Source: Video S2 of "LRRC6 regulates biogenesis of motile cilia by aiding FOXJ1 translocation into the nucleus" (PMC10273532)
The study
The authors made Lrrc6 knockout mice and compared them with wild-type littermates to ask what the protein LRRC6, found in the cytoplasm of cells with motile cilia, does in those cells. They used electron microscopy, protein and RNA measurements, antibody staining and airway basal cell organoids.

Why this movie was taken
It is part of the examination of cilia in living tissue. The brain of a postnatal day 14 Lrrc6-/- mouse was put in ice-cold PBS and cut into 100 µm coronal slices, and the ependymal cells of the ventricles were filmed on an Axio Observer A1. Single panel, greyscale, apparently transmitted light; no fluorescent marker is mentioned. The methods give 100 frames per second; no clock is printed, and whether the file keeps every frame is not stated. Scale bar 20 µm. A companion movie shows a wild-type mouse.

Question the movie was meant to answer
Do the cilia of the ventricle ependymal cells move in this genotype, and if so, how?

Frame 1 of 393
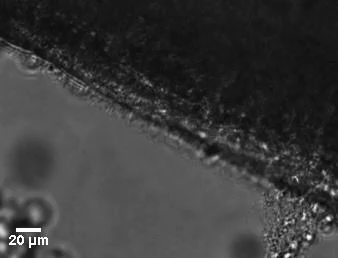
The ependyma is a single layer of multiciliated cells lining the brain ventricles, and here it forms the border between the dense, light-blocking brain slice and the clear fluid of the ventricle, now PBS. Each mature ependymal cell normally carries a tuft of 9+2 cilia on its apical face. Outer and inner dynein arms use ATP to slide neighbouring microtubule doublets, and the tuft beats in a shared direction, typically many times per second, moving cerebrospinal fluid along the wall. From other work, LRRC6 (DNAAF11) helps assemble these dynein arms in the cytoplasm before they are carried into the cilium. The knockout therefore tests whether cilia built without it can still generate bending.

The mutant cells have evidently grown cilia: a fringe of fine, hair-like projections, roughly 5–10 µm long, stands out from the wall into the lumen, clearest along the upper half of the visible wall. This suggests that ciliogenesis and basal body docking do not strictly need LRRC6, though contrast alone cannot show the axoneme inside. Rounded cells lie free in the lumen, probably shed during slicing, and a granular tissue mass meets the wall farther along. A single frame cannot tell beating from stillness; the following frames must show whether the projections change angle or curvature.

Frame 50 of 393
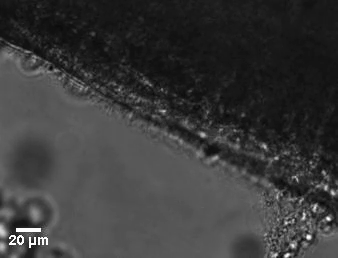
The mutant cilia show no beat over this interval: the fringe stands at the same angles, with the same gaps between projections, at every sampled moment. If the file keeps all 100 frames per second, this spans about half a second, time for several strokes of a normal ependymal tuft. A beating tuft would be caught at different phases, and repeated sampling at the same phase along the whole wall is unlikely. Small twitches below this resolution remain possible.

The upright but still cilia fit axonemes lacking working dynein arms, probably because LRRC6 is not there to help assemble them, so doublets cannot slide and bend the shaft. Cold, nutrient-free PBS or slicing damage could also stop cilia; the wild-type slice is the control for that.

The fluid itself is moving. A very faint, out-of-focus body drifts parallel to the wall, about 40 µm out, away from the granular tissue at roughly 55–60 µm/s, while the rounded cells in the lumen stay put and are probably stuck. Since the cilia beside it are still, the carrier is probably a passive bath current, though its source is outside the view.

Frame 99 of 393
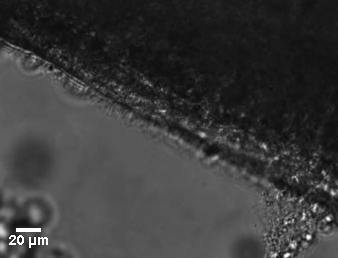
The mutant ependymal cilia remain immotile: along the clearest stretch of wall, the shafts keep the same lean and spacing throughout, with neither a stroke nor a visible sideways bend. At 100 frames per second, if every frame is kept, the record now covers about one second. That makes a brief pause between strokes a less likely explanation, since no neighbouring tuft starts up either.

The lumen is not still: the faint drifting body moves another 30 µm or so along the wall at 60–70 µm/s, past larger bodies that hold their places and are probably resting on the dish. Still cilia cannot be driving it, so a bath current is the likely carrier, and particle transport alone would be a misleading test of ciliary pumping here. One of the rounded bodies on the wall, perhaps a swollen or damaged cell, rocks by about 0.3 µm, as a loosely held cell would in moving fluid; this is not a ciliary stroke.

Stillness alone cannot separate missing dynein arms from arms that are present but inactive. The failure of dynein-arm assembly expected without LRRC6 remains the likely cause, to be tested by electron microscopy of the axonemes.

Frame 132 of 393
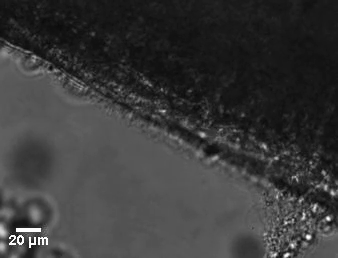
The mutant ependymal cilia still do not beat: over these 33 frames, about a third of a second if none were dropped, the fringe keeps its lean and spacing, with no stroke, twitch or travelling wave along the wall. The moments compared are unevenly spaced, about 50–60 ms apart, so a regular beat hidden by sampling at the same phase is now less likely, though very small tip movements could be missed.

The shafts nevertheless stay extended. Microtubule doublets are stiff and hold a cilium out passively, whereas bending requires dynein to slide them, so this is what motor loss without loss of the scaffold would look like.

The large bodies in the lumen hold position, but the bath around them flows: a second, stronger out-of-focus body comes across the granular tissue and follows the faint one along the wall at roughly 50–60 µm/s. Two bodies in file suggest a steady current, probably passive because the cilia are still. In other mouse models, immotile ependymal cilia impair cerebrospinal fluid movement and often lead to hydrocephalus (PMC5895051), but this slice cannot show that outcome.

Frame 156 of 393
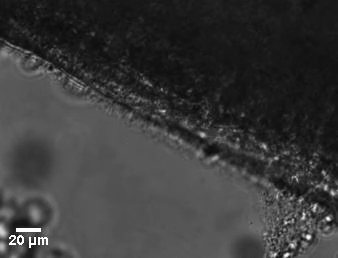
The mutant ependymal cilia stay immotile for another 24 frames, about a quarter of a second if none were dropped: the shafts keep their lean and gaps at each moment compared, 40 ms apart, with no stroke or wave.

The fluid is moving past them. The out-of-focus body leaves the granular tissue and advances 12–13 µm along the wall, about 50 µm/s at 100 frames per second, while the granular mass and the larger bodies, probably stuck, stay put. A small in-focus speck beside that mass drifts roughly 4 µm, diagonally toward the wall and away from the mass. That is farther than a micrometre-sized particle would usually diffuse, although the speck is too small to size here and may be smaller.

Because the neighbouring cilia do not move, a passive current, from convection or settling of the bath, is probably the cause. In ependymal explants, beating cilia drive flow of about 20 µm/s (PMC10442439), so this drift is fast enough to be mistaken for ciliary pumping; only the still shafts argue against that reading.

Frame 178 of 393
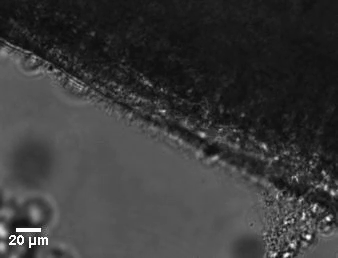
The mutant ependymal cilia remain immotile through another 22 frames, about 0.2 s if none were dropped. The shafts keep the same lean and spacing at moments 30–40 ms apart, and no tuft starts a stroke while its neighbours rest.

The small speck beside the granular tissue no longer approaches the wall. It wanders by 1–2 µm and ends a little more than 1 µm farther from the wall, a path that fits random jostling. The large out-of-focus body, by contrast, keeps advancing along the wall in the same direction, by at least 10 µm in this interval. The speck may be sheltered near the granular tissue or at another depth, so it does not report the flow in the open lumen.

Sustained, directional transport therefore does occur here, alongside cilia that do not bend. It probably comes from the bath and not from dynein, since no shaft makes a stroke that could push the fluid.

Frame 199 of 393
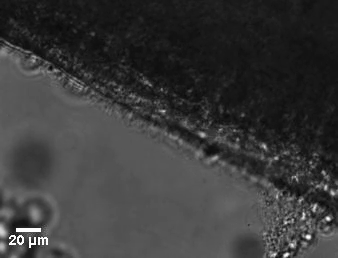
The mutant ependymal cilia remain immotile through another 21 frames, about 0.2 s if none were dropped. The shafts keep their lean and gaps at moments 30–40 ms apart, and no tuft twitches or starts a stroke. The record now spans about 2 s on that assumption, so an occasional beat anywhere along the resolved wall becomes harder to propose, although the blurred stretch near the granular tissue cannot be judged as well.

The large out-of-focus body moves on by about 11 µm, still parallel to the wall and some 30 µm from it, at about 50 µm/s. The small speck drifts about 2 µm away from the granular tissue, in roughly the same direction, with a small reversal midway, and looks more compact at the end, probably because it also moved in depth. The tissue beside it does not move. Both movements fit a passive bath current, with Brownian jostling added for the speck; the still cilia give no mechanism for driving it.

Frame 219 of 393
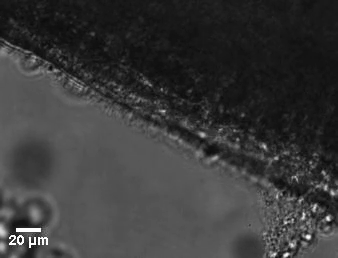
The mutant ependymal cilia stay immotile for another 20 frames, about 0.2 s if none were dropped. Along the sharp stretch of wall, the shafts keep their lean and gaps at moments 30–40 ms apart, and no tuft begins a stroke.

The small speck beside the granular tissue now only jitters in place, then ends about 1 µm back toward that tissue, partly undoing its last drift. At 100 frames per second, diffusion alone would move a micrometre-sized particle roughly 0.6 µm in this time, so Brownian motion could account for most of this displacement.

The current in the open lumen has not stopped, however: the large out-of-focus body travels another 10 µm along the wall at about 50 µm/s. The fluid is therefore carried past the ependyma while the speck close to the granular tissue is not, probably because drag from that tissue, or a different depth, shelters it. Flow beside motionless shafts points to the bath as its source and says nothing for or against dynein in these cilia.

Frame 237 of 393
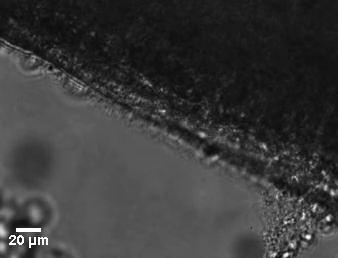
The mutant ependymal cilia remain immotile for another 18 frames, about 0.2 s if none were dropped. The shafts on the sharp stretch of wall keep their lean and gaps at moments 30 ms apart, with no stroke in any tuft, as expected if dynein is not bending the axonemes.

The small speck beside the granular tissue drifts a little over 2 µm, mainly back toward that tissue and about 1 µm away from the ventricle wall. The large out-of-focus body moves the other way along the wall, away from the granular tissue, by about 11 µm at roughly 60 µm/s. The two therefore do not sample the same flow: the open lumen carries a steady along-wall current, while the fluid near the granular tissue may be sheltered or recirculating, with Brownian jostling on top. Neither movement is matched by any stroke of the cilia between them and the wall, so passive bath motion remains the probable driver.

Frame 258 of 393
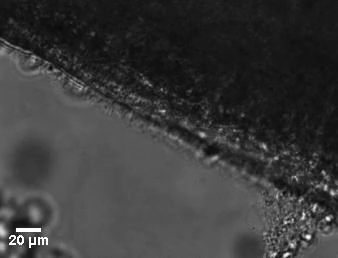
The mutant ependymal cilia remain immotile for another 21 frames, about 0.2 s if none were dropped. Along the sharp stretch of wall, the shafts keep their lean and gaps at moments 30–40 ms apart. They look slightly crisper at the end, but at unchanged angles, so this is probably focus or compression rather than a stroke. The record now covers about 2.6 s on the same assumption, still without a beat in any resolved tuft, as expected if dynein is not bending the axonemes.

The small speck beside the granular tissue moves by just under 2 µm, ending nearer that tissue. The large out-of-focus body continues steadily the other way along the wall, by about 14 µm at 60–70 µm/s. Its pace barely changes from one interval to the next, which fits a bulk current in the bath. Sustained flow along the wall is thus present although the cilia are still, so the evidence for lost motility rests on the shafts themselves.

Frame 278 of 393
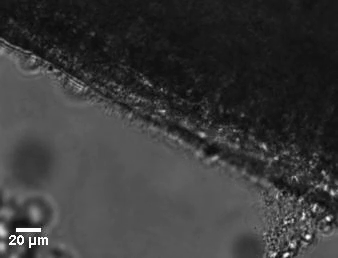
The mutant ependymal cilia remain immotile for another 20 frames, about 0.2 s if none were dropped. Along the sharp stretch of wall, the shafts keep their lean and gaps at moments 30–40 ms apart, so the record, now about 2.8 s on that assumption, still contains no visible stroke in any resolved tuft.

The small speck creeps about 1.5 µm closer to the granular tissue and grows fainter, probably by moving in depth. The large out-of-focus body advances another 13 µm along the wall, at about 65 µm/s, now alongside the middle of the visible ependyma. Continuous transport of this kind is what a beating ependyma would normally sustain, yet here it passes shafts that do not move. A passive current in the bath is therefore the probable cause, and the movie cannot say what drives it. The still shafts show lost bending, but not whether the dynein arms are missing or merely inactive.

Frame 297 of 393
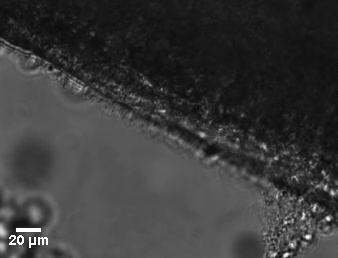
The mutant ependymal cilia remain immotile through another 19 frames, about 0.2 s if none were dropped. In the close view of the fringe, individual shafts keep their roots, lean and gaps at moments 30–40 ms apart; they soften and sharpen slightly together, without a change in angle, which is compression or focus rather than bending.

The record now covers about 3 s on that assumption. Cooling slows dynein's ATP cycle, but even a tuft slowed to one or two beats per second should have completed several strokes by now. Simple slowing by cold PBS is therefore a poor explanation, although complete arrest by cold or slicing damage still needs the wild-type slice to exclude it. Loss of working dynein arms without LRRC6 remains the probable cause.

The out-of-focus body drifts about 11 µm farther along the wall, while the larger bodies in the lumen stay where they are, probably stuck. The larger rounded body on the wall begins to change, its dark rim widening and its core brightening, while the fringe next to it does not, so that body is probably shifting in depth or changing shape by itself.

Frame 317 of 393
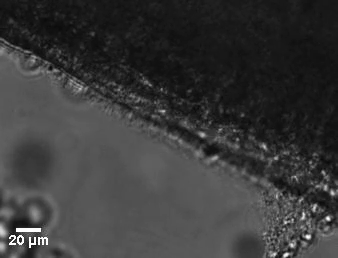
The mutant ependymal cilia remain immotile for another 20 frames, about 0.2 s if none were dropped. Along the sharp stretch of wall, shafts keep the same roots, lean and gaps at moments 30–40 ms apart; the slight softening and sharpening affects fringe and tissue together, so it is focus or compression, not bending.

The shafts do not sway passively either, although the fluid is moving: the out-of-focus body passes about 26 µm from the wall at 55–60 µm/s. A cilium is anchored by its basal body and stiffened by its microtubule doublets, and flow slows close to a wall, so such a current should deflect it too little to see here. The body may also lie at a different depth from the shafts in focus. Their stillness therefore rules out a visible beat, but not fluid movement around them.

The record now covers about 3.2 s at 100 frames per second. Dropped frames would make it longer, giving a slow or occasional beat still more time to appear. Failed dynein-arm assembly without LRRC6 remains the probable cause.

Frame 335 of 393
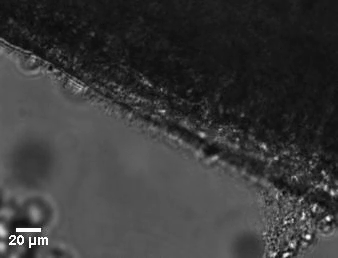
The mutant ependymal cilia remain immotile for another 18 frames, about 0.2 s if none were dropped. On the sharp stretch of wall, the shafts keep their roots, lean and gaps at moments 30 ms apart, while the stuck bodies in the lumen and the granular tissue also stay put. The faint brighter patch in the open fluid is the out-of-focus body, which drifts another 12 µm along the wall at 60–65 µm/s, so the passive current continues.

The sharpness of individual shafts adds to the case. In a normal tuft beating 10–20 times per second, a ciliary tip sweeps several micrometres in a few tens of milliseconds, so it would probably smear within an exposure of up to 10 ms. These shafts are separately resolved each time, which argues against a fast beat hidden by the sampling. Very small tip vibrations remain possible. Axonemes that are built but cannot slide their doublets, probably through failed dynein-arm assembly without LRRC6, still fit best.

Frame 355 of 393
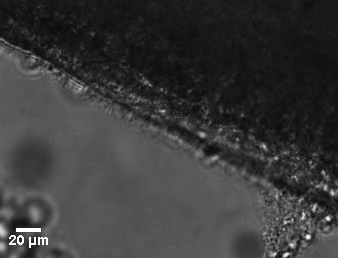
The mutant ependymal cilia remain immotile for another 20 frames, about 0.2 s if none were dropped, bringing the record to roughly 3.5 s. The shafts keep their roots, lean and gaps at moments 30–40 ms apart, and the tissue and the stuck bodies hold their places too. Only the out-of-focus body in the open fluid travels, about 13 µm farther along the wall at its usual pace.

The stillness is shared along the wall. The sharp fringe runs for about 50 µm, and since ependymal cells are typically around 10 µm across, it probably belongs to several neighbouring cells, none of which beats. Patchy slicing injury would more likely leave some tufts active, whereas a defect inherited by every cell, such as failed dynein-arm assembly without LRRC6, should stop them all. Arrest by the cold bath could be equally uniform, so the wild-type slice remains the control for that.

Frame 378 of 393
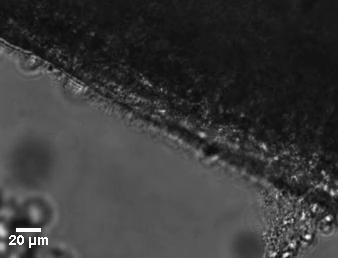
The mutant ependymal cilia remain immotile for another 23 frames, about 0.2 s if none were dropped, taking the record to roughly 3.8 s. On the sharp stretch of wall, the shafts keep their roots, lean and gaps at moments 30–40 ms apart. The bodies on the wall and the stuck ones in the lumen hold position, while the out-of-focus body drifts about 13 µm farther along the wall.

Lost motility may also affect how the tufts are organised. In other work, fluid flow helps orient ependymal cilia, and immature cells respond to it more strongly than mature ones (PMC9680496). If these cilia never beat, the flow they would normally make is missing while they mature, so their basal bodies may be poorly aligned by day 14, and restoring dynein late might not at once restore directed flow. That is a guess: this side view does not resolve basal body orientation, the current seen in the dish says nothing about flow in the living ventricle, and the movie cannot show whether the cilia were already still before slicing.

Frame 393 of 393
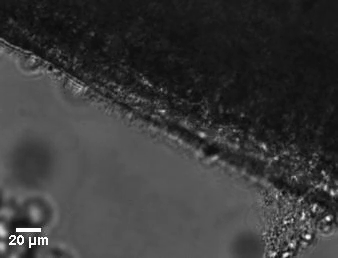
The mutant ependymal cilia stay immotile to the end of the record: over these last 15 frames, about 0.15 s if none were dropped, the shafts keep their roots, lean and gaps at moments 20–30 ms apart, while the out-of-focus body still drifts past, about 8 µm along the wall. The movie's answer, over about 3.9 s on that assumption, is that these cells bear cilia but no tuft visibly beats. Even the blurred stretch of wall flickers no more than the deep tissue; only vibrations below about 0.2 µm stay untested. In the companion wild-type slice, a ventricle wall flickers strongly throughout, so this kind of preparation lets normal cilia beat.

The completeness of the arrest is informative. In other work, losing only inner arms often leaves an abnormal beat and losing outer arms leaves a slow or feeble one, sometimes none, whereas assembly-factor defects usually remove both; patients with an LRRC6 mutation lacked both arms and showed no ciliary motion (PMC3602302). Loss of both arm types is therefore the probable cause here, but electron microscopy must show it.

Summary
Ependymal cells line the brain ventricles and normally move cerebrospinal fluid with tufts of motile cilia, in which dynein arms slide microtubule doublets to bend each shaft. From other work, LRRC6 helps assemble those arms in the cytoplasm. In this Lrrc6-/- slice, the cells bear a fringe of extended cilia roughly 5–10 µm long, so building the cilium does not strictly need LRRC6. From frame 1 to frame 393, about 3.9 s if all 100 frames per second were kept, no tuft makes a visible stroke: the shafts keep their roots, lean and gaps. The fluid does move. A very faint out-of-focus body (frames 1 to about 180) and a stronger one (from about frame 100 to the end) drift parallel to the wall, 25–40 µm out, away from the granular tissue at a steady 50–70 µm/s, while the largest bodies stay put, probably stuck. A small speck beside the granular tissue only wanders by a few micrometres (frames 132–278). Because the cilia beside the flow are still, it is probably a passive bath current. The scaffold stands, but nothing visibly bends it; failed dynein-arm assembly is the probable reason.

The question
No: the ependymal cilia of this Lrrc6-/- mouse show no visible beat, so there is no stroke pattern to describe. The movie answers this clearly for the sharp stretch of wall, roughly 50 µm and probably several cells. Across all frames, the rapid flicker of the fringe is no stronger than that of the deep tissue, and the blurred stretch nearer the granular tissue shows no excess either; a sway of about 0.2 µm or more on the sharp stretch should have been detected. In the companion wild-type slice, the same measure is about 30 times higher at a ciliated wall than in its deep tissue, which makes general arrest by cold or cutting unlikely, though it is one slice of each genotype. The movie does not show the cause; electron microscopy must show whether dynein arms are missing. Patients with an LRRC6 mutation lacked both arm types and showed no ciliary motion (PMC3602302).

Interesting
1. Out-of-focus bodies travel along the wall at about 60 µm/s although the cilia do not beat, no slower than flow driven by beating ependyma in explants, about 20 µm/s (PMC10442439). Transport in an open slice is therefore no proof of ciliary pumping. I am sure of the steady drift of the stronger body, less so of the faint one, and unsure of their depth and of what drives them. Tracking fluorescent beads at known depths along mutant and wild-type walls, in a sealed chamber, would test it.

2. Neighbouring shafts hold different but fixed leans. Cilia that never beat may lack the fluid-flow feedback that helps orient ependymal cilia in other work (PMC9680496), leaving tufts poorly oriented. This is a guess, since a side view cannot show orientation, and lean may also reflect slicing. Staining basal bodies and basal feet en face, at several postnatal ages, would test it.

3. Rounded bodies sit on the ciliated wall throughout. One rocks by about 0.3 µm near frames 50–65, and the larger one widens its dark rim and brightens at its core from about frame 260 to 340, while the fringe beside it does not change. They could be loosely attached, swollen or damaged ependymal cells, perhaps from slicing, or from ventricular enlargement if this mouse had hydrocephalus. I am sure of their presence, but not of their identity or origin, nor whether the change is in shape or depth. Viability dye and ependymal markers in both genotypes, plus sections from brains fixed before cutting, would separate these possibilities.

